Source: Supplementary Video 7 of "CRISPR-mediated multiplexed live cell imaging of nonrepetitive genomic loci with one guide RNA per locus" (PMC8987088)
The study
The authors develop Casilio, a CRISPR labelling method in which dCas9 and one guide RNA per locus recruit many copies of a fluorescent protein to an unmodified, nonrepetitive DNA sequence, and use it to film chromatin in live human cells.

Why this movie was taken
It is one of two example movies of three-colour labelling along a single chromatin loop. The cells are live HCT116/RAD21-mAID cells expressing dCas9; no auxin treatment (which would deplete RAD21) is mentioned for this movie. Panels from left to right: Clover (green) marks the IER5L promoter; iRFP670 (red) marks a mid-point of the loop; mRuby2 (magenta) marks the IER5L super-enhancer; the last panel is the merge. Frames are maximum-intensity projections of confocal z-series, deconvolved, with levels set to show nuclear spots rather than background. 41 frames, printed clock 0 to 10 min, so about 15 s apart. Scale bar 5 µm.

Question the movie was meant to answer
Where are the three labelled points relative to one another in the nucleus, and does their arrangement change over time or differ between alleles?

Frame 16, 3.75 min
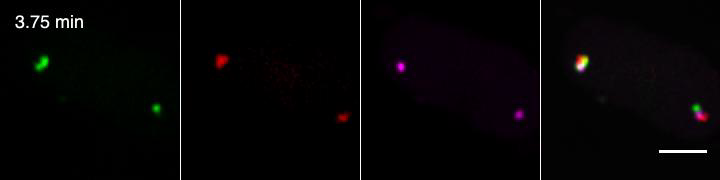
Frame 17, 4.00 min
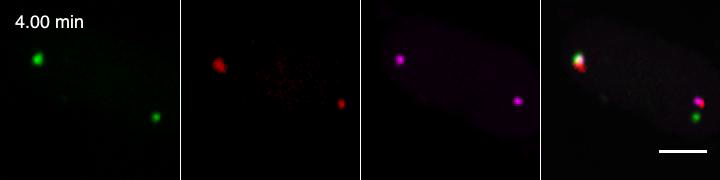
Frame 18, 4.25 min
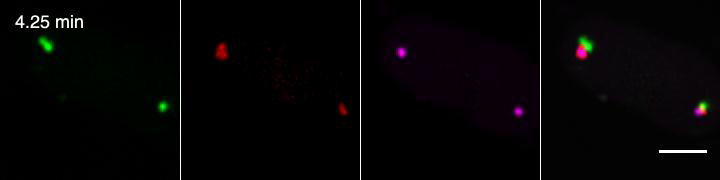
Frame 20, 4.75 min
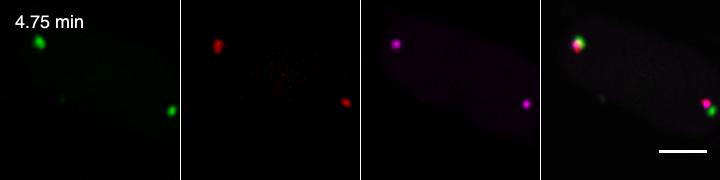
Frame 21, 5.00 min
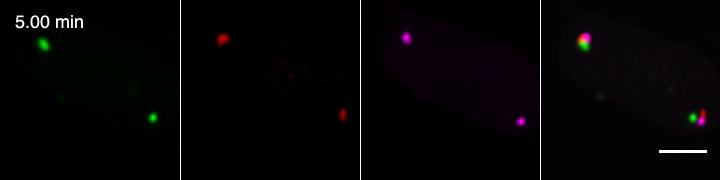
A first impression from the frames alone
The two alleles converge along the nuclear long axis by an amount that a roll or a rigid tilt of the nucleus cannot easily explain. Seen: promoter separation is about 14 µm at the start, about 15.5 µm at 4.75 min and about 8 µm at 10.00 min. The mid-point and super-enhancer end at about 8.6-8.8 µm, so the labels agree. The doublet allele alone moves about 5 µm inward while the visible outline shortens little. Inference: most of the lost distance lies along the long axis, and a roll about that axis, offered in the notes, leaves this component unchanged. If the contents instead tilted rigidly, shortening 15.5 to 8 µm would need about 13 µm of depth between the alleles (square root of 15.5² minus 8²), more than the visible short width of the nucleus (roughly 10 µm by eye). Real approach of the two chromatin regions, or flow of chromatin inside the envelope, is therefore favoured. Such long-range movement within minutes is unusual for interphase chromatin, which is normally confined. A cell preparing for mitosis, a stressed cell, or cytoskeletal force transmitted to chromatin are possible causes.

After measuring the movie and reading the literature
Two labelled gene spots wander unusually fast
In one filmed nucleus, two spots meant to mark the two copies of one gene came about 7 µm closer within minutes while the nuclear outline stayed nearly still, and each moved far more freely than the same gene did in another of the paper's movies; why is untested.

What cannot be tested comes first: the movie is a projection without a DNA stain or a non-targeting control, so the depth of the spots, and whether they sit on chromosomes, are unknown.

The observation itself is correct. In this one nucleus all three labels show the two IER5L spots about 14 µm apart at the start, 15 µm at 4.75 min and 7.9-8.7 µm at 10 min. The nuclear haze stays 9 µm wide, keeps its angle and shortens only from 19.1 to 17.6 µm, partly because it dims. A speck at its edge moves much less than the spots.

The reader was right to doubt one rigid tilt, and timing says so better than geometry. The left spot moves inward up to frame 32 and stops; the right stays at its end until about frame 34 and then comes in. Their steps are nearly uncorrelated.

Real approach or flow of chromatin is not established. What stands out is how freely the spots move. Squared displacement in 15 s is 0.29 and 0.53 µm² here, against 0.004-0.013 for the same promoter and super-enhancer in Video 2. Counting alleles, 3 of 4 in the two three-colour movies are fast and 0 of 4 in the two-colour Videos 2 and 4. The left spot spreads like a free walker; the right is subdiffusive, as tethered chromatin would be. Random walkers with these steps end this close in 9% of runs from the start but 1.3% from frame 15, a window picked afterwards, so an inward bias remains possible.

In both alleles the colours fall on one path if read red, magenta, green, with fitted times near 0, 4-5 and 10-11 s. Motion between channels may therefore explain much of the changing three-point arrangement in this movie, and the paper's plot for this nucleus is jagged. Against a simple account, the mobile allele of Video 6 fits the opposite order, some other nuclei in the paper are jagged too, and I do not know the acquisition order.

Green-only spots also appear at changing places in this nucleus, and guide plasmids are known to seed liquid-like bodies mistaken for loci. Unanchored bodies are my leading inference at about 40%; unusually loose chromatin, at 35%, is almost as likely. The paper shows the alleles in separate crops and, in the parts opened, never plots the distance between them. A chromatin stain, a plasmid-free or non-targeting guide, and simultaneous channels would decide.

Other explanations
Real, abnormally mobile chromatin (early G1, pre-mitotic, light-damaged or dying cell, cytoskeletal force): about 35%, barely below the leading reading. For: two sites with all labels; right spot subdiffusive; green doublet on the left could be replicated copies. Against: size of the motion compared with Video 2; left exponent about 1. No chromatin marker, so untested.
Chromatin flow inside the envelope with some tilt: about 13%. For: decline steeper than most random walks, outline shortening up to 1.5 µm, 4-frame correlation -0.28. Against: no significant mean drift, no simultaneous motion.
Rigid tilt or turn: about 7%. Against: near-constant outline; left stops at frame 32, right moves after 34. Depth is not visible, so successive turns or a nucleus about as deep as long are not excluded.
Stage drift, display or codec artefact: about 5%. Against: speck, three channels, outline.

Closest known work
Nearest: PMC11928936 (opened at passages): transfected sgRNA plasmids make spurious transcripts that form liquid-like nuclear bodies scored as false-positive foci. Same: plasmid-delivered guides with fluorescent RNA-binding probes. Differs: no Casilio or PUF mention found; about 16 foci per cell with a nonsense guide rather than two three-colour spots; no mobility measurement found. Left as new: only a measured contrast in spot mobility in the movies of this paper, with cause unknown.
PMC5863892 (opened at passages): tagged guide transcripts give nonspecific foci, worse with more RNA-binding motifs.
PMC10022681 (opened at passages): CRISPR-tracked chromosome 19 loci are subdiffusive; the left spot here is not, the right one is.
PMC535927 (opened at passages): non-chromosomal nuclear bodies show obstructed, simple and directed motion. Different particles.
PMC9652286 (abstract only): CRISPR FISHer, single-guide-style imaging by phase-separating assemblies.

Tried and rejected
Stage drift (control speck, outline). Fully frozen outline from compression (pixels update; merge panel agrees). Single rigid tilt (sequential timing). Steady drift over the whole movie (mean step not significant). Ordinary chromatin motion: at a generous 0.05 µm² per 15 s, 0 of 20,000 simulated runs reached 8.4 µm. First green and red tracking of Video 6 switched spots and was replaced by a search around the magenta spots. Green haze was too dim and iRFP haze too bleached to test the outline. Channel timing as a common order for both three-colour movies: not upheld, the fitted orders are opposite.

